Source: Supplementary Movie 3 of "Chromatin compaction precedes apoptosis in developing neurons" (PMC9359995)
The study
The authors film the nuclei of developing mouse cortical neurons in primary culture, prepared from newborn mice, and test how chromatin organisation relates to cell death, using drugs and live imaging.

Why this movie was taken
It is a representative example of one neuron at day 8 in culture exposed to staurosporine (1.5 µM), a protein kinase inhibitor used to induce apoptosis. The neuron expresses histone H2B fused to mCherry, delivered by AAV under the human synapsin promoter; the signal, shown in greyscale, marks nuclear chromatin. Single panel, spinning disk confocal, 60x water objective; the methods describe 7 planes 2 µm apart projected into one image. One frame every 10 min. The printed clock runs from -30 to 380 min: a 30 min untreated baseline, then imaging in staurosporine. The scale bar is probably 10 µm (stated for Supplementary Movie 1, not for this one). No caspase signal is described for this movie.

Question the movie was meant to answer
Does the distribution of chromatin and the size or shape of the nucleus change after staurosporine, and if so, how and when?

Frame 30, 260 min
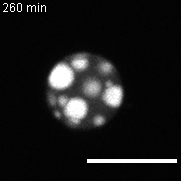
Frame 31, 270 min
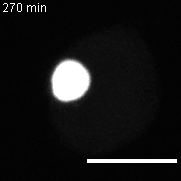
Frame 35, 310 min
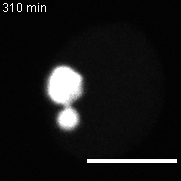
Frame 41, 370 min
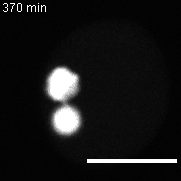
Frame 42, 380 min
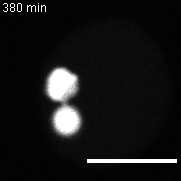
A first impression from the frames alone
Smooth, unblebbed compartment swells for almost two hours after nuclear collapse and keeps its H2B-mCherry. The haze keeps a smooth oval outline while it widens, with no blebs, breakup or visible loss. Classical staurosporine apoptosis usually involves shrinkage and blebbing, so this looks more like swelling after apoptotic-type condensation, perhaps because ROCK is inhibited or ion pumping fails. Which compartment it is matters. An 8.5 µm spherical nucleus has about 230 µm² of surface, whereas two flat faces of the last haze outline (about 185 µm²) already need about 370 µm². A ballooned envelope would therefore probably need extra membrane, for example from the ER, so a cell body or a plasma-membrane blister looks more likely. The haze seems uniform, but is too dim to judge whether organelles exclude it.

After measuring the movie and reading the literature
Dying neuron's cell body fills, then keeps widening
In one drug-treated neuron (1 of 3 filmed cells labelled apoptotic), tagged histone suddenly filled a faint, smooth compartment, probably the cell body, as the nucleus collapsed, and its outline then widened by roughly 25 to 40% over 110 minutes without visible loss of signal.

This rests on one cell, and two tests it needs cannot be run: there is no membrane or dye marker, and no height. The same event is absent from the two other apoptotic neurons filmed.

What is seen is firm. Until 260 min the H2B-mCherry signal is confined to the nucleus, even in averaged, stretched frames. At 270 min, with the chromatin collapsed to one bright mass, a faint even haze with a sharp border surrounds it. The outline goes from 55 µm² (shrunken nucleus) to 134 µm² in one interval, then widens in every frame to 186 µm² at 380 min. The fit bridges the scale bar; fixed thresholds in the clear area give a smaller gain, 24-25%. The border moves outward on all measurable sides, becomes smoother, and shows no blebs. It is not glare: it is a plateau with an edge about 1 µm wide. The late rise in a ring around the core is 4.69% of baseline nuclear signal, against 0.71% or less elsewhere.

What it means is inferred. The simplest reading is that the nuclear barrier failed and unbound tagged histone filled the existing cell body. The compartment is large and slightly angular at first sight, and its size matches somata in Fig. 4b. A ballooned nuclear envelope would have to more than double in outline just after shrinking. A plasma-membrane blister is not excluded.

Swelling in volume is less sure. Until 320 min the intensity falls to 0.77, close to the 0.75 expected for isotropic dilution, if the projection reports concentration; the projection type is not stated. Later the test goes against pure swelling: 0.61 is predicted at the end and 0.80 measured, so flattening or further release from the core is needed. Area times intensity stays at 0.91-1.11 of the start, so no loss is visible. That is consistent with a membrane closed to proteins of this size, but says nothing about pumps or ROCK.

The authors show this cell in Fig. 1b with the haze unlabelled. The figures and passages examined, including Supplementary Fig. 5, concern nuclei. Escape of nuclear proteins in apoptosis, histones included, is known, and smooth swelling with retained protein is known in other cells and death modes. What remains is a clear timed example in one neuron, and a caution that a shrinking nucleus may sit in a widening cell body.

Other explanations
1. Plasma-membrane balloon or blister. For: late smooth oval, eccentric chromatin, uniform fill. Against: large and angular when first seen, surrounds the chromatin. About 12%; not excluded without a membrane marker.
2. Ballooned nuclear envelope. For: chromatin lies within and against its edge. Against: outline 55 to 134 µm² in 10 min just after the nucleus shrank. About 6%. The reader's membrane-area argument is reasonable but assumes the shape.
3. Flattening or spreading at constant volume. For: flat late intensity with growing area. Against: early dilution, rounder outline. Overlaps with the soma reading; about 30% as the main cause of the widening, and at least as likely as swelling after f36.
4. Continued release of H2B-mCherry from the core, masking dilution. Fits the late intensity; cores saturate, so untestable. An addition to swelling, not an alternative to widening.
5. Glare, display scaling, drift or threshold effect. Against: sharp remote edge, fixed thresholds still rise, all-round motion, constant background. Under 2%.

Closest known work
Nearest: PMC7184752 (opened), a review: staurosporine and other triggers bring nucleophosmin, nucleolin and histone H1 into the cytosol, and the nuclear envelope breaks down in apoptosis. Same: nuclear protein escapes. Differs: fibroblasts, mainly early and Bax-dependent, no core histone, no widening of the cell.
PMC4911378 (opened): histone H3 rises in cytoplasmic fractions of staurosporine-treated neuroblastoma cells. Same: core histone, neuronal line. Differs: bulk fractions, no single-cell timing.
PMC10657445 (opened): NINJ1 controls large-protein release in secondary necrosis; swelling activates it. Differs: MEFs, swelling from other triggers.
PMC9754625 (opened): ballooned pyroptotic macrophages retain LDH when NINJ1 is blocked. Differs: cell type and death mode.
PMC5216131 (abstract only): DFNA5 cleavage favours secondary necrosis over apoptotic bodies.
Left as new: the timing, in 1 neuron, of abrupt H2B-mCherry spread at nuclear collapse followed by 110 min of smooth widening with retention.

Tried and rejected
Rejected: glare (edge and plateau, other movies), drift (motion on all measurable sides), moving threshold (fixed thresholds still rise, but by 24-25% in the clear area rather than 39%), repeated frames, background change. Found nothing: neurite stump, cytoplasmic haze before f31, organelle gaps; the haze is only 8-10 grey levels in 8-bit video. Came out against the bold reading: no repeat in 2 other apoptotic cells; dilution test fails after f36; final size is not beyond somata in Fig. 4b. Not possible here: membrane or dye test, height, core signal, osmolarity.

